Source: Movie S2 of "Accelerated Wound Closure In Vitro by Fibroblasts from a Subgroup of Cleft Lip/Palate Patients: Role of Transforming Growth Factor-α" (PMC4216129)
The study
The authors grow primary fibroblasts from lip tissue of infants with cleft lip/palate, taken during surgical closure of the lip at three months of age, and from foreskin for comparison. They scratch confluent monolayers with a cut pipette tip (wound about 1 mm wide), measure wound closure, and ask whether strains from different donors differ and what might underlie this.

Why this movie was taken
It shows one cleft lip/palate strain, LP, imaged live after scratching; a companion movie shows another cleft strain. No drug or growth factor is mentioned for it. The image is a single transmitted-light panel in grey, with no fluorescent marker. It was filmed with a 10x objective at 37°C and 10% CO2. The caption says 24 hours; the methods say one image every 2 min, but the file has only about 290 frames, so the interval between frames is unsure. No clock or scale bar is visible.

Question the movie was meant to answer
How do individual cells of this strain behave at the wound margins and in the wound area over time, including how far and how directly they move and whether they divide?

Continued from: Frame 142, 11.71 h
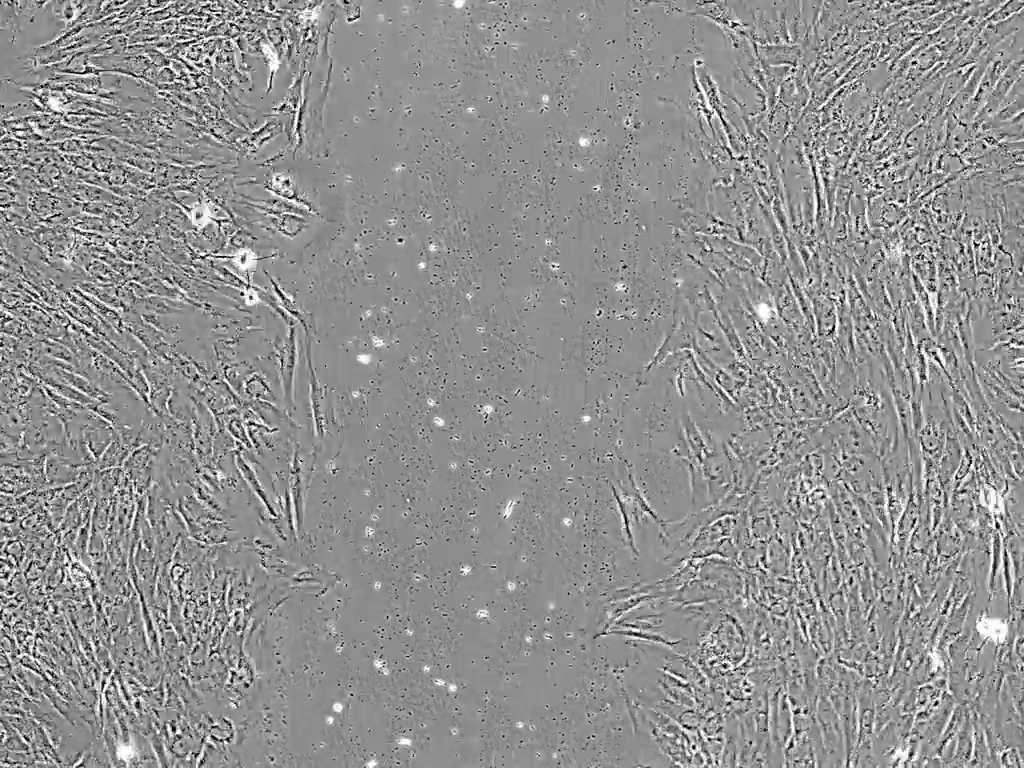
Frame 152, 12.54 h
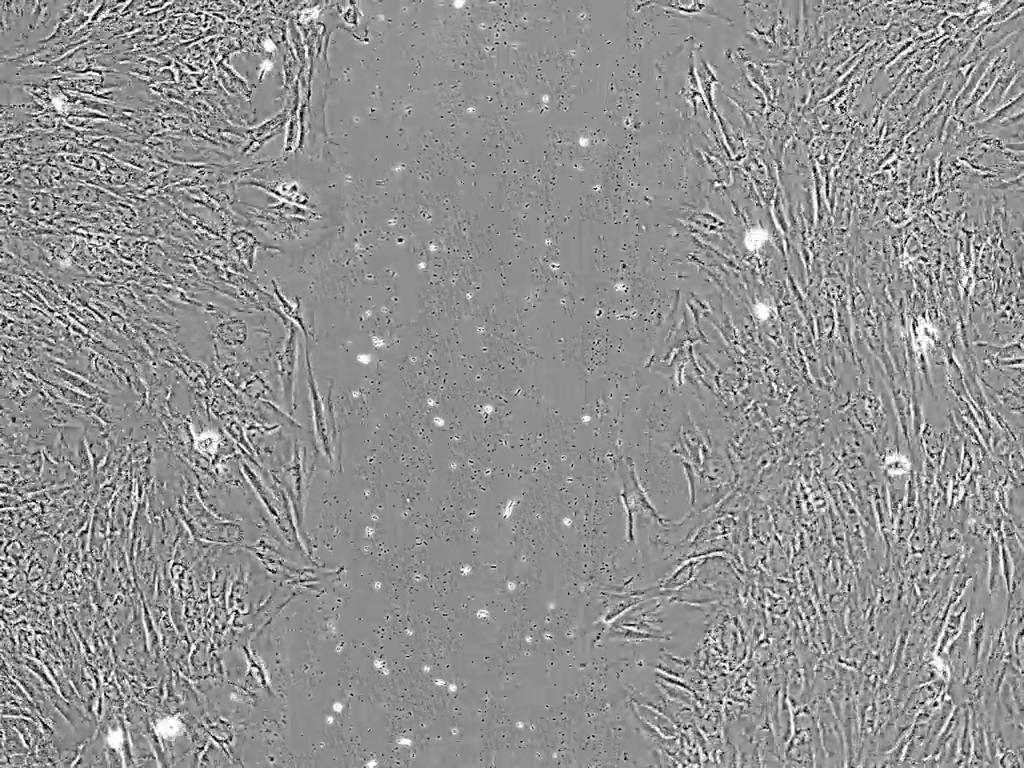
Mitosis is still the monolayer's most visible activity, and cells pass through it quickly. Of the two cells rounded beside the left edge, the nearer lengthens at 11.96 h, is two-lobed at 12.04 h and has parted into two bodies by 12.12 h, showing cytokinesis; both cells have flattened by 12.29 h. Deep on the right, a bright mass separates into side-by-side bodies by about 11.9 h and flattens by 12.12 h. Above it, another bright cell gives way to narrow profiles between 12.29 and 12.37 h, probably daughters rebuilding adhesions. High on the left, by contrast, the cell that had shrunk to a bright spindle parts into two small bodies by 12.29 h that do not re-spread; failed re-spreading and death are both possible.

Replacements round up on both sides, including one just behind the right margin. A deeper right cell shows a dark band across its middle at 12.54 h, possibly a metaphase plate, while another above it turns ragged or lobed.

Migration stays slow. On the left, slender cells lengthen obliquely and one thin tip crosses further into the gap. The low-right pair now forms a forked shape still linked to the border, so neither cell has clearly detached. The centre remains empty.

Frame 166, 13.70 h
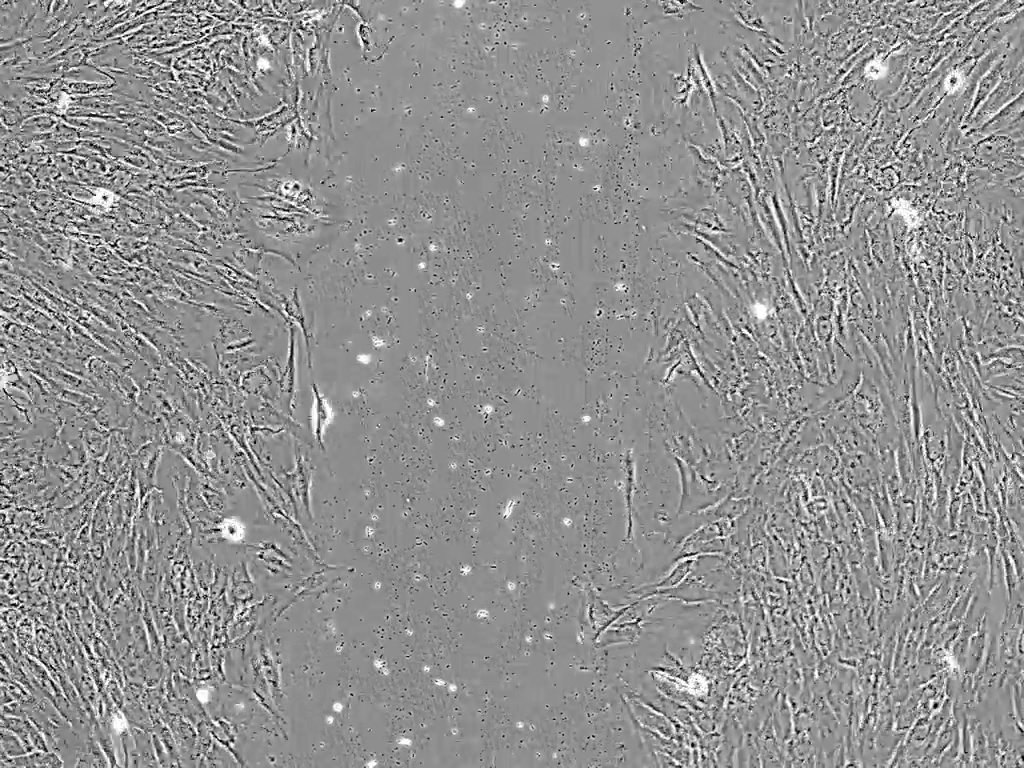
The fibroblasts keep cycling rapidly, and one now appears to have broken free into the wound. Low on the right, the forked shape loses its link to the border by 13.29 h and remains as one slender cell lying alongside the gap. Its rear adhesions probably released. The "pair" I described may have been one splayed cell's edges, and its orientation shows little drive toward the centre, which stays empty.

The cell with the dark band is drawn out at 12.71 h and leaves narrow parallel profiles by 12.96 h, supporting the metaphase reading. The cell rounded behind the right margin likewise gives way to slender profiles, while a neighbour becomes two-lobed at 12.96 h and flattens by 13.12 h. On the left, another is round at 12.96 h, elongated at 13.12 h and flat by 13.29 h.

The two small bodies high on the left stay bright and unspread, more than two hours after that cell shrank, so death is now likelier than slow mitotic exit.

More round up on both sides by 13.70 h. At the left margin, a slender leader abruptly shortens into a bright spindle, perhaps entering mitosis or simply retracting.

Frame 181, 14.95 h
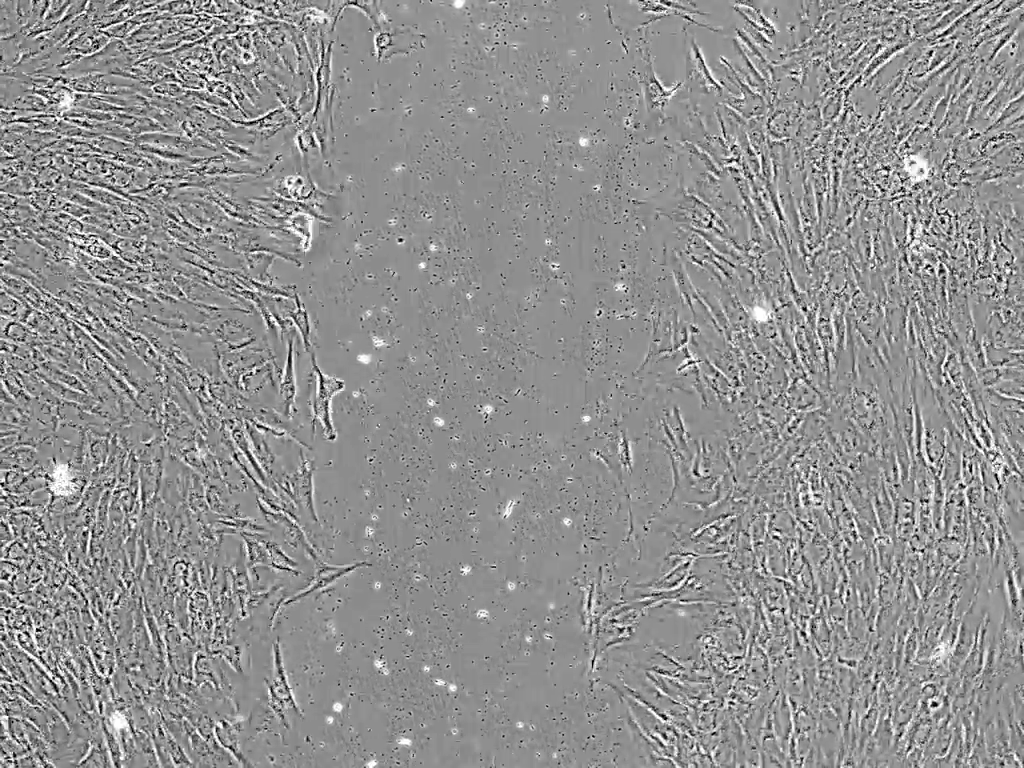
A leading fibroblast divides at the left wound edge, and its daughters re-spread almost at once. The shortened spindle was entering mitosis: it is a sphere tethered by a thin process at 13.95 h, probably a retraction fibre, and two touching spheres by 14.28 h. Both flatten by 14.53 h. They lie along the edge, but by 14.95 h one broad protrusion points into the gap, probably a renewed actin-driven lamellipodium.

Behind both margins, several rounded cells finish dividing: one low on the right is two-lobed at 14.12 h and flat by 14.28 h, and another high on the left follows by 14.53 h. Fewer rounded cells remain by 14.95 h.

Migration gains locally. Low on the left, a slender cell pushes its thin tip further across the edge. The lone cell on the right branches and re-aims without travelling far. High on the left, a broad flat cell abruptly contracts after 14.78 h, perhaps retracting or entering mitosis. The centre stays empty.

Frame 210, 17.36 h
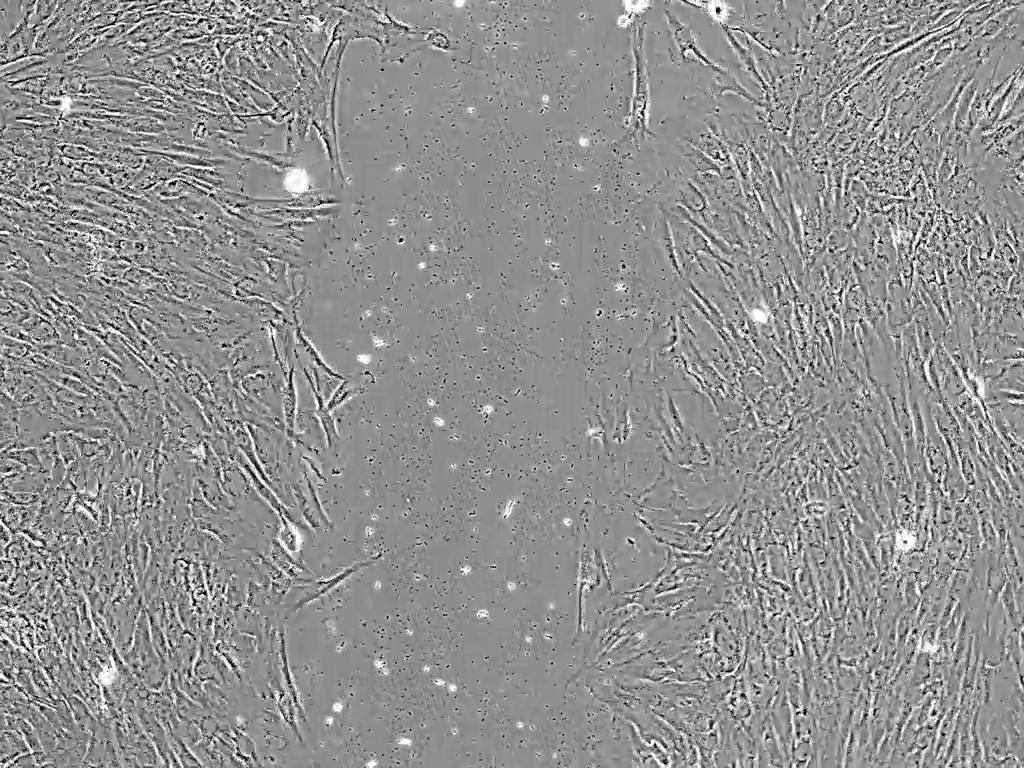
The left-edge fibroblasts combine division with modest forward movement, and one recent division now points into the wound. The broad cell that contracted high on the left was probably entering mitosis: it is bright and compact at 15.36 h, then flattens by 15.78 h into slender parallel profiles that lengthen across the edge by 16.94 h. Cleavage itself is not resolved. The speckled cell just above it has been at this margin since the start and has been carried inward with it, so its granules or vacuoles are long-standing; it rounds into a bright sphere by 17.02 h, which could be mitosis or death.

Elsewhere rounding is brief. One body deep on the lower right elongates by 15.78 h and is gone by 16.11 h, while a leader there rounds only around 16.11 h. More margin cells round by 17.36 h.

The earlier left-edge daughters keep remodelling protrusions but gain little. Low on the left, a cell shortens its rear as its tip advances slightly, probably releasing rear adhesions by actomyosin pull. Near the top left, another extends further into the gap, whereas right-side leaders mostly align along the edge. The centre remains empty.

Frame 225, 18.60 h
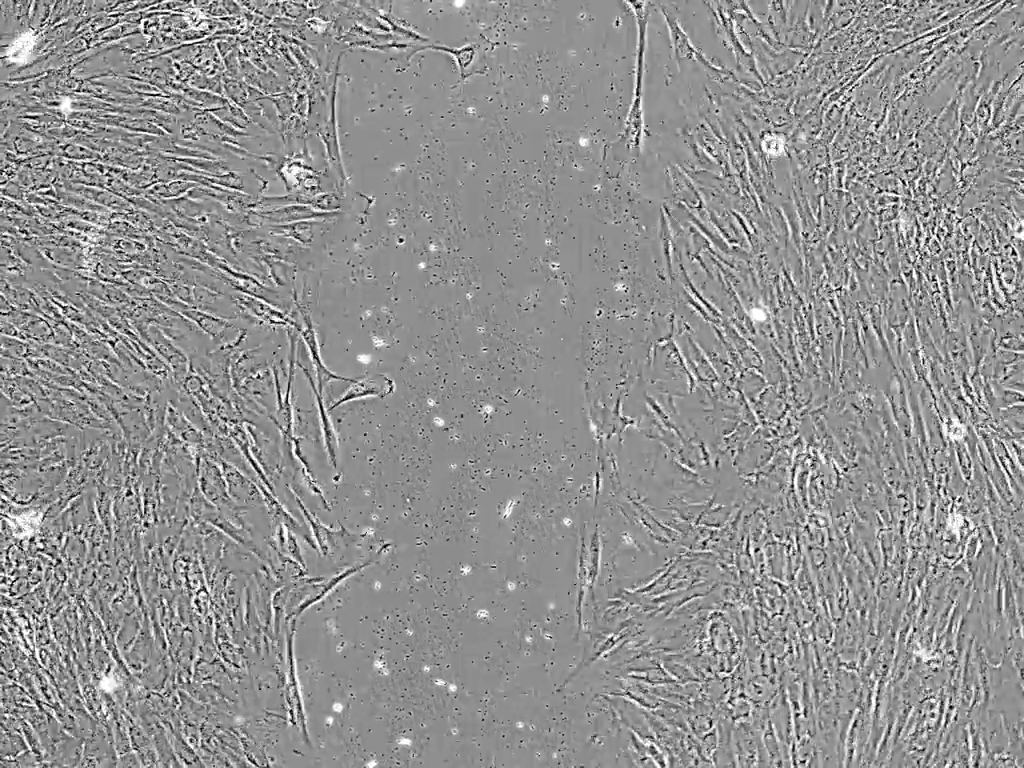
The left-edge fibroblasts now show clearer forward protrusion, while divisions continue behind and among them. Midway along that edge, a forked leader turns its narrow tip into a broad front reaching further into the gap, and near the top left another leader's tip also advances and fans out. Both suit actin-driven lamellipodia pulling against a long, still-attached rear. Their neighbours mostly lengthen along the edge, so direction remains a matter for individual cells.

Low on the left margin, a cell draws in at 17.36 h, is spherical by 17.61 h, two-lobed by 18.19 h and slender by 18.44 h: mitosis costs this leader about an hour of migration. Deep on the right, two cells similarly elongate or become lobed at 17.77 h, then flatten by 17.94 h.

The bright sphere high on the left lengthens at about 17.7-18.0 h and flattens by 18.35 h, which makes division likely. What remains is a mottled body much like the speckling it carried before rounding, so the mottling is no sign of death. New cells round on both sides, and the centre stays empty.

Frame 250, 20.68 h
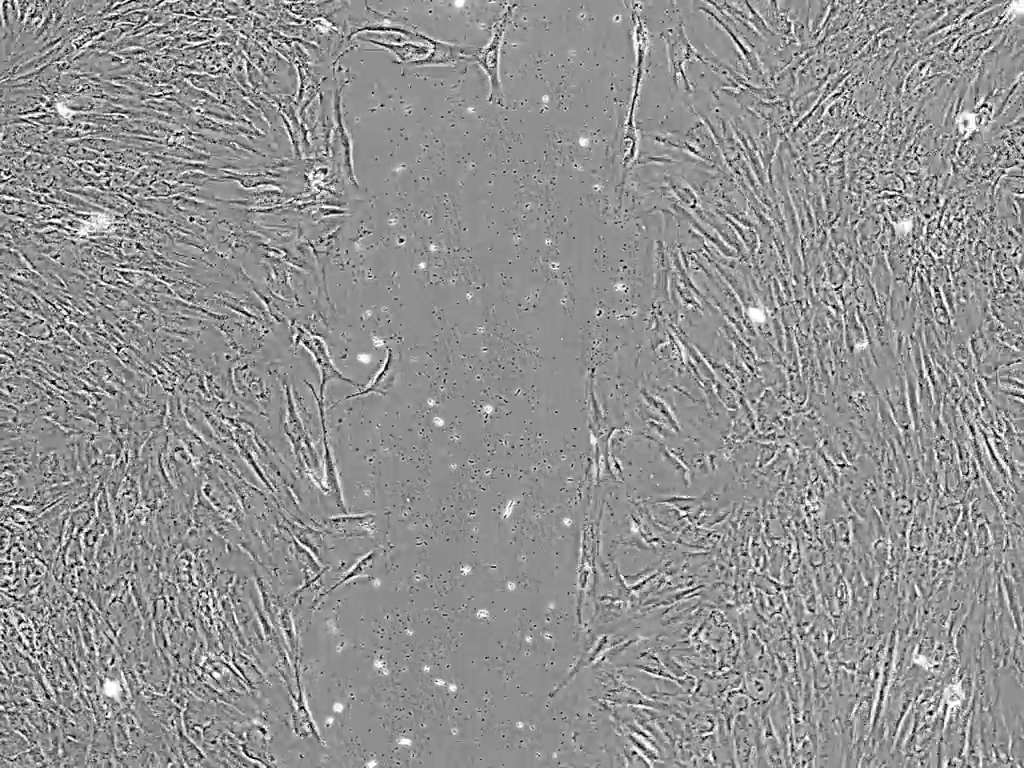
The fibroblasts keep dividing at and behind the left edge, while its leaders spend more effort re-aiming than advancing. Behind that edge, two cells are spherical at 18.93 h, elongated or lobed by 19.27 h and flat by 19.60 h. High on the margin, another is spherical at 20.01 h and leaves narrow parallel profiles by 20.35 h, probably daughters re-spreading. The speckled body beside it stays flat and dim and shifts slightly toward the gap, as expected of a living, granule-laden cell rather than a dead one.

Near the top left, the foremost cell advances further, then its front spreads along the wound axis, with a thicker cell body following. The forked leader's broad front instead narrows and curves along the gap without net gain, so its lamellipodium was not persistent. Low on the left, a cell shortens by withdrawing its rear while its tip barely moves, probably as rear adhesions release. Right-side leaders still mostly lie along the edge, and the centre stays empty.

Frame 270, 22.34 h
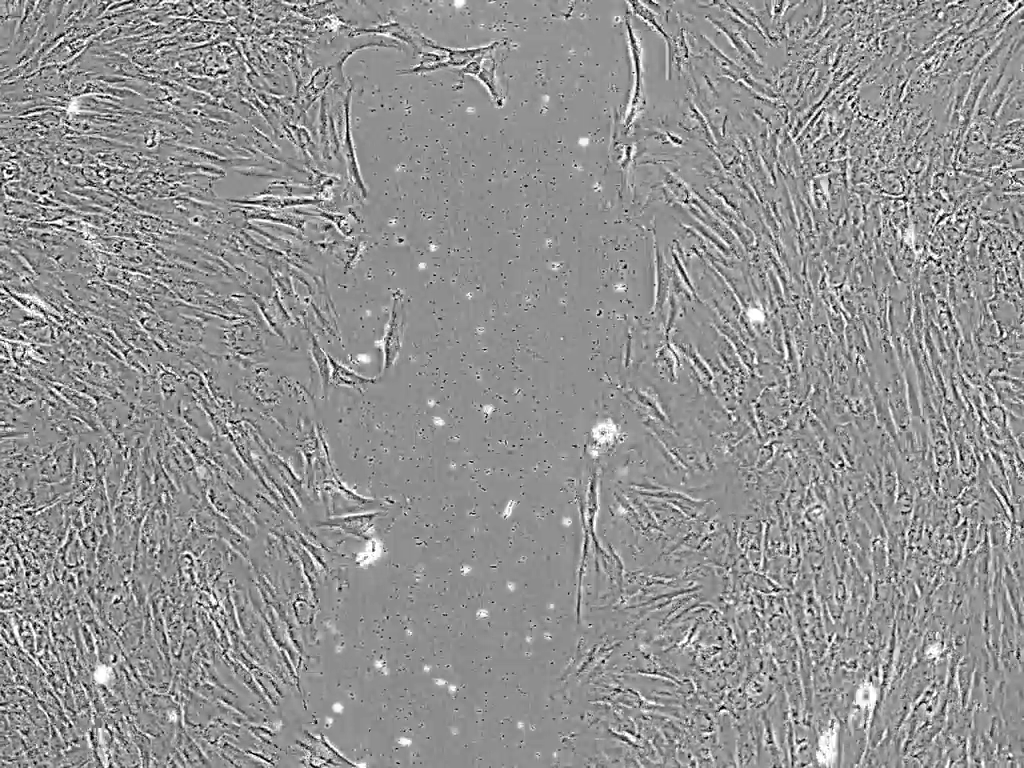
Division now reaches the foremost fibroblasts on both sides, pausing the cells best placed to invade. Near the top left, the leading cell draws in and is a bright sphere by 21.26 h, still touching the cell behind it, then re-spreads by 22.09 h into forked processes deep in the gap. This suits mitosis, though cleavage is not resolved. Low on the left, a border cell shortens, is spherical by 21.76 h and becomes lobed by 22.34 h, probably starting cytokinesis. A right-margin leader is round by 22.09 h. In the left monolayer, two rounded cells flatten within about half an hour each.

The forked leader loses its long rear process between 21.76 and 22.09 h, probably as rear adhesions release. Its curved front thickens into a spindle along the gap, so it may be a separate, linked cell rather than a lamellipodium. The speckled body high on the left dims around 21.5 h but is still there at 22.34 h, having moved a little further inward with the margin, so that cell survived its rounding. The centre stays mostly empty.

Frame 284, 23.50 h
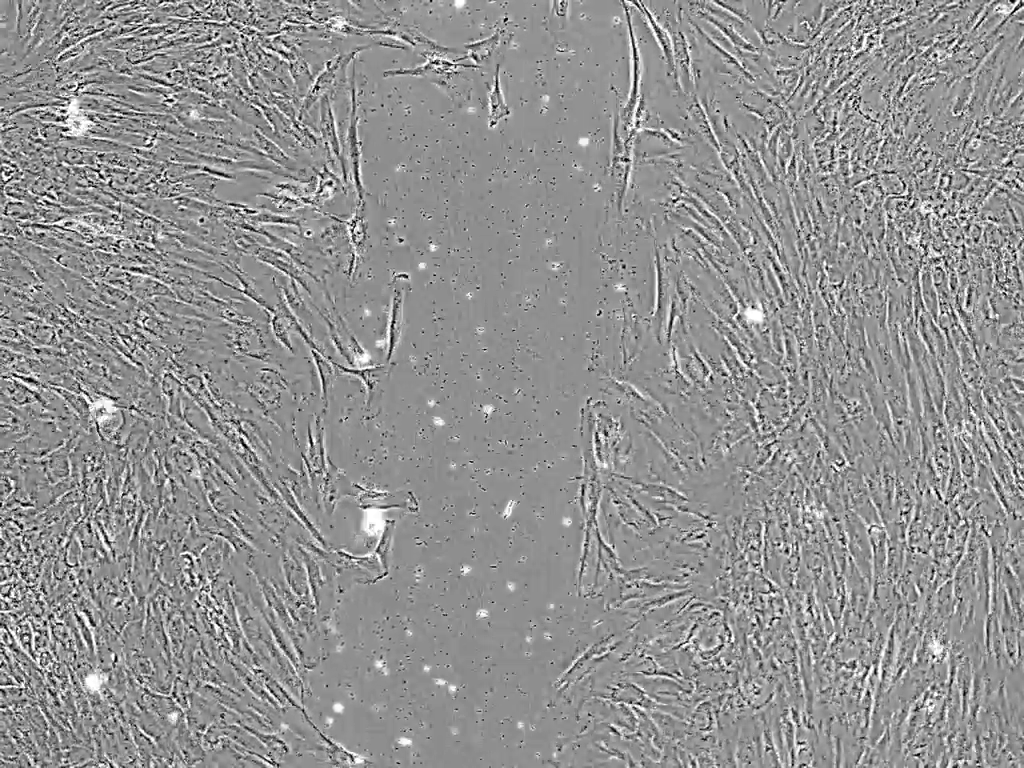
The fibroblasts' latest divisions are now supplying cells to the wound itself. Near the top left, the foremost cell's forked processes separate by 23.34 h into two bodies: one stretches back toward the margin, while the other stands alone in the gap with a broad front and thin tail. This makes its earlier mitosis much more likely and probably reflects daughters crawling apart and breaking their last link.

Low on the left, the lobed cell flattens by 22.75 h and sends processes outward, but a neighbour is spherical by 23.09 h, pausing in turn. The right-margin leader flattens between 22.51 and 22.92 h into profiles along the edge, probably daughters. High on the left, another border cell rounds by 22.75 h, looks lobed at 23.09 h and is flat by 23.34 h.

The midway spindle lengthens along the gap, still touching the cell behind it, favouring a separate cell. Thus individual invasion continues, and although directional persistence is weak, the two borders' small gains have closed about half of the starting gap after nearly a day.

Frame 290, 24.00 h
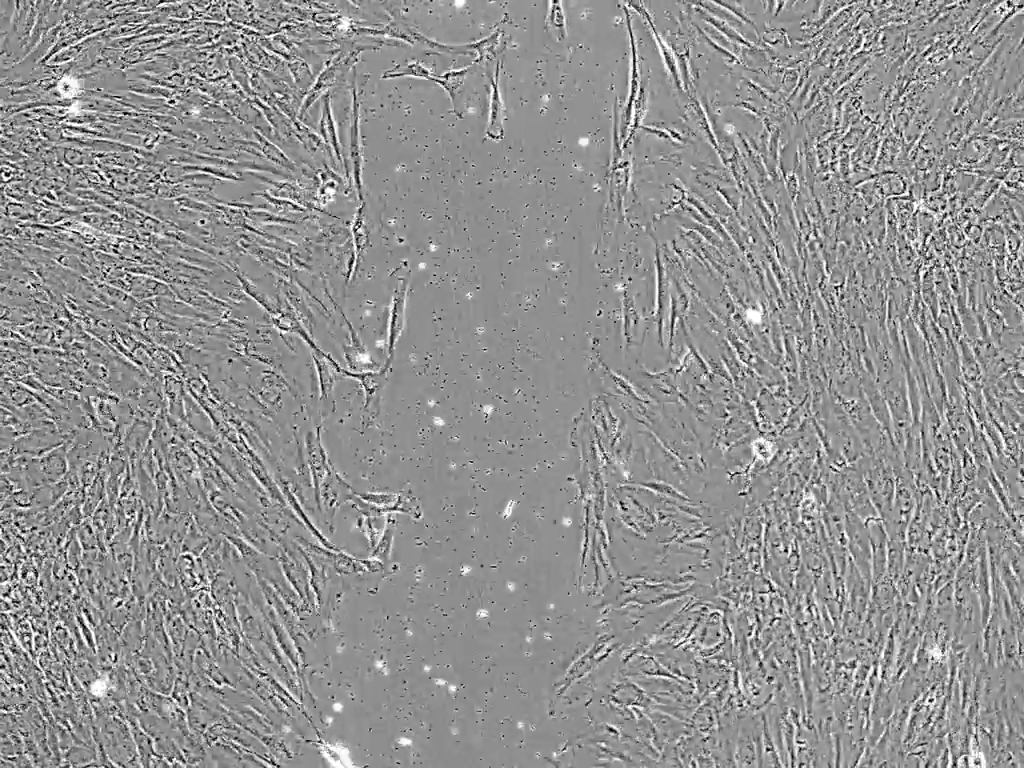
The fibroblasts end the movie still dividing at the margins and pausing leaders in turn. Low on the left edge, the cell that was spherical breaks into a lobed, elongated body at 23.67-23.75 h and flattens into thin processes by 24.00 h, probably daughters re-forming adhesions. Deeper in that monolayer, another bright cell elongates by 23.75 h and blends into its neighbours by 24.00 h. Further down the left edge, a slender leader contracts into a bright body, perhaps entering mitosis or retracting. Behind the right margin, a cell rounds by 23.83 h on branched processes, probably retraction fibres.

The lone daughter near the top left moves its broad front along the wound axis, its lengthening tail now meeting the tip of the cell behind. Its presumed sister re-branches with little net gain. Another slender cell enters the gap from beyond the field.

Thus frequent division and individual, weakly directed migration have together left a little under half of the starting gap open at 24 h, with both borders advanced and the two sides not yet meeting.

